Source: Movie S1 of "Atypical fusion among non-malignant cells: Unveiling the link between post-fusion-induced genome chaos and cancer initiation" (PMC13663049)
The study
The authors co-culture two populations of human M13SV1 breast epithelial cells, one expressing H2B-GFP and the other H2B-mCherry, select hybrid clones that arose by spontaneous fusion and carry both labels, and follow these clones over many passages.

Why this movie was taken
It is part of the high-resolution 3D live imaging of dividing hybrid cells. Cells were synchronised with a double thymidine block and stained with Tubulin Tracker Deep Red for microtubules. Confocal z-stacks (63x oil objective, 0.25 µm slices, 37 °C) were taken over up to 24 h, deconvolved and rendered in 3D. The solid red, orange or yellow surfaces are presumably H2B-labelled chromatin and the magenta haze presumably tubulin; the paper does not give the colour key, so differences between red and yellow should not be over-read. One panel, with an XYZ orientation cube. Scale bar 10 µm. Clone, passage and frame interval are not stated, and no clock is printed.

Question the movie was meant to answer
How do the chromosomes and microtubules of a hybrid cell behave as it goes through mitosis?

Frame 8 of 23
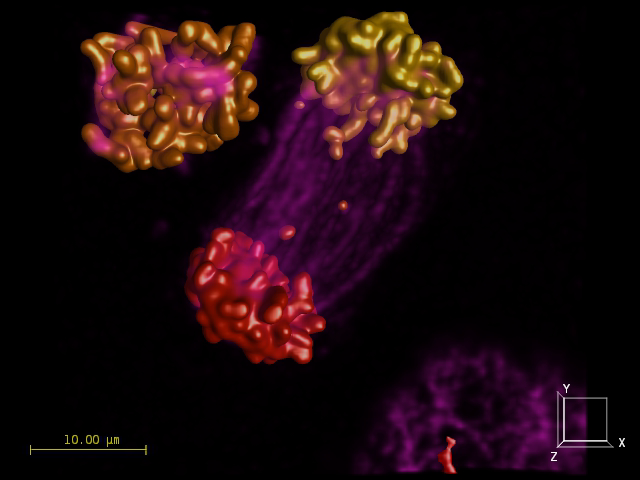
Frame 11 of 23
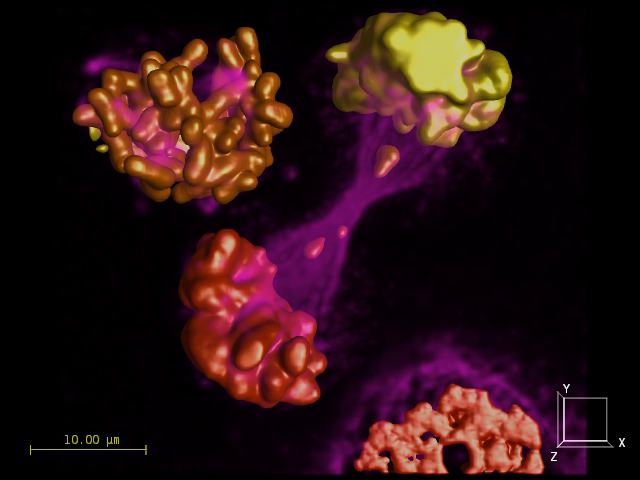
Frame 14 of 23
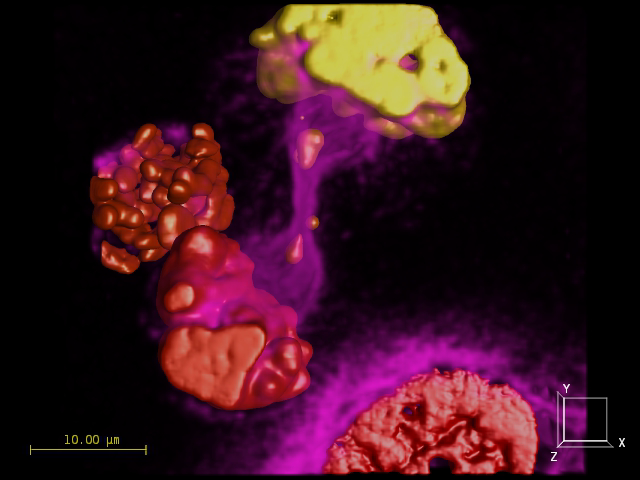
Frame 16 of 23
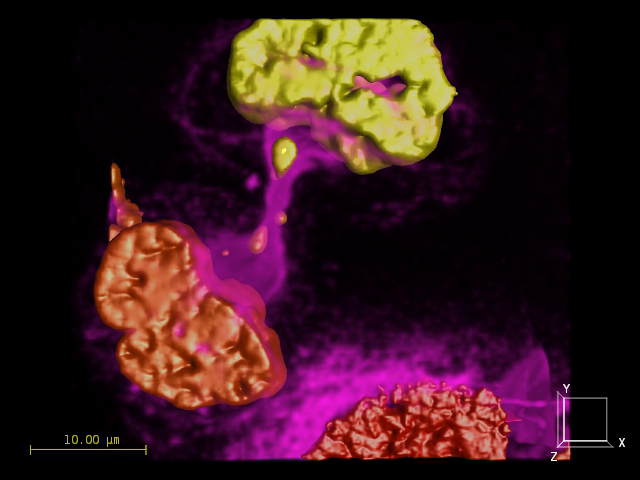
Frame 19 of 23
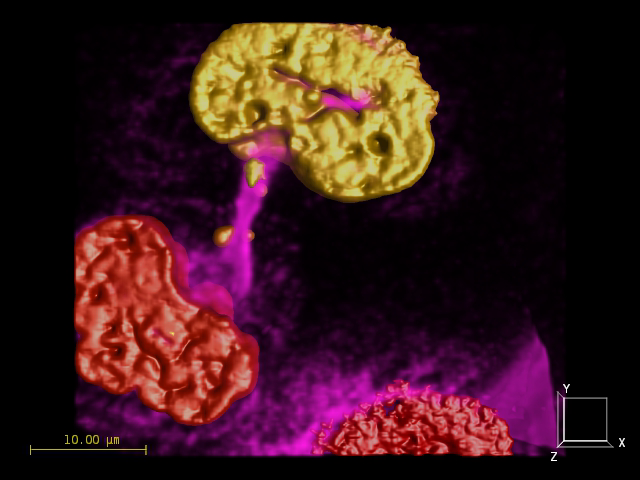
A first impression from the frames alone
Row of chromatin bodies along the division axis may be a chromatin bridge broken up by the threshold. Seen: in frame 7 several small bodies form an irregular row between the two sets. From frame 8 onward fewer bodies remain, and by frames 19-22 the bleb, spindle, knob, bead and teardrop lie along or against one cable. Taper directions of the bridge bodies often follow or point to the cable. Inference: they could be thick parts of one or more stretched chromatids joined by sub-threshold DNA, rather than independent lagging chromosomes. Established: dicentric or under-replicated DNA can form bridges, and ultrafine bridges can lack histones, so H2B would miss them. This differs from whole-chromosome lagging in mechanism and in the genome rearrangements expected.

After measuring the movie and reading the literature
Bridge or stragglers: rendered chromatin between daughter nuclei
In one dividing hybrid breast cell, two drop-shaped pieces of chromatin stay between the daughter nuclei with their long axes roughly in line, as a stretched or broken chromosome bridge could look, but the movie shows only thresholded surfaces and cannot show whether DNA joins them.

When a dividing cell leaves chromatin between its daughters, it matters whether the pieces are stray chromosomes or visible parts of one stretched chromosome. The first mainly changes chromosome number; the second can break and rearrange DNA. The first reader suggested the second for this cell, which the authors caption as showing lagging chromosomes.

The deciding tests cannot be run. Between bodies the haze has the same red-to-blue ratio as tubulin elsewhere, 1.10, so the movie displays H2B only as surfaces, a mode named in Methods. A missing link means nothing, and there are no centromere or bridge markers.

The pieces are real, but not one row. In frame 7 about seven bodies and drip-like ends are visible by eye, scattered across the spindle, most overlapping the upper set. Segmentation isolates two there and three in frame 8, so I cannot claim a counted clearance.

Three bodies then persist near the cable. The upper looks like the end of a necked arm in frame 8 and is free by frame 11. It points at the lower teardrop within 17 degrees in 7 of 7 frames, and the lower points back within 15 degrees in 10 of 10, until it swings aside. Late on, the lower body keeps its tip against the cable. This suits the thick parts of a bridge.

Several measurements go against it. The cable could align any body, and I did not compare with its axis. The tapers are weak and no stronger than in the tripolar movie S3, which has no such pair. The round bead lies 0.8-1.5 µm off the line in frames 11-18. The lower body jumps 2.8 µm towards the bead between frames 10 and 11. The teardrops approach from 13.9 to 7.0 µm between frames 9 and 17 while the nuclei stay about 25 µm apart (rescaled by); neither a taut thread nor recoil after a break predicts that simply.

Published work leaves both open: stretched bridges lose histone signal, gaps in mitotic bridges are common and argued often to be real breaks, bridged chromosomes may lag, and both defects can share a mitosis.

I put the bridge-plus-stragglers mixture level with plain lagging chromosomes, about 42% each. This is one cell, in projection, without a clock, with one comparable movie; Fig. 2c could not be opened. Viewing raw H2B stacks of frames 7-12 at stretched contrast would be the cheapest test. The value is a caution about the caption, not a new phenomenon.

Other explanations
1. Independent lagging chromosomes or chromatids caught in the bridge (about 42%, level with the mixture). For: authors' caption; off-line M; lateral and independent movement of L; separate bodies of the same kind in S3. Against: the frame-8 neck of U; long alignment; L and U stay by the cable to the end.
2. Acentric fragments or debris in the cleavage plane (about 12%). For: M about 1 µm; the paper reports gamma-H2AX foci in all dividing cells of its fixed set and extrachromosomal DNA. Against: no break or centromere marker in this movie; the neck of U.
3. Rendering artefact with no real bodies (about 4%). For: size and colour depend on display. Against: L and M are tracked in more than 10 independent frames. The shrinkage of U after frame 18 may still be clipping or threshold.

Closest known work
PMC8505897 (opened at passages), nearest: discontinuities in 43.84% of mitotic bridges, 73.03% of those gamma-H2AX positive; argues that many are real breaks and cites others who disagree. Same: gapped bridge chromatin in mitosis. Differs: induced bridges with markers. Left as new: only the possible occurrence in one fusion-hybrid division captioned as lagging chromosomes.
PMC7347108 (opened at passages): stretched bridges lose fluorescent histone signal; GFP-BAF shows them better.
PMC4718638 (opened at passages): bridged chromosomes lag near the equator and may form micronuclei, so the two classes overlap.
PMC2851613 (opened at passages): HeLa H2B-GFP under replication stress; bridges and lagging chromatids in the same mitosis; 37% and 63% of 212 micronuclei.
PMC8699595, PMC6316547 (search abstracts only): trapped bridges delay abscission; ultrafine bridges.

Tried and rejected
A faint red link in the haze: ratio flat, but the display carries no H2B volume signal, so it refutes nothing. Surface colour as object label: changes between frames and is tinted by haze. One straight U-M-L thread: M is off it. All frame-7 bodies as one bridge: scattered across the spindle by eye. An automatic count of clearance from frame 7 to 8: failed to support it, 2 isolated then 3. Strong taper as a bridge mark: skewness overlaps S3. MOESM12 and MOESM13 as extra cells: duplicates.

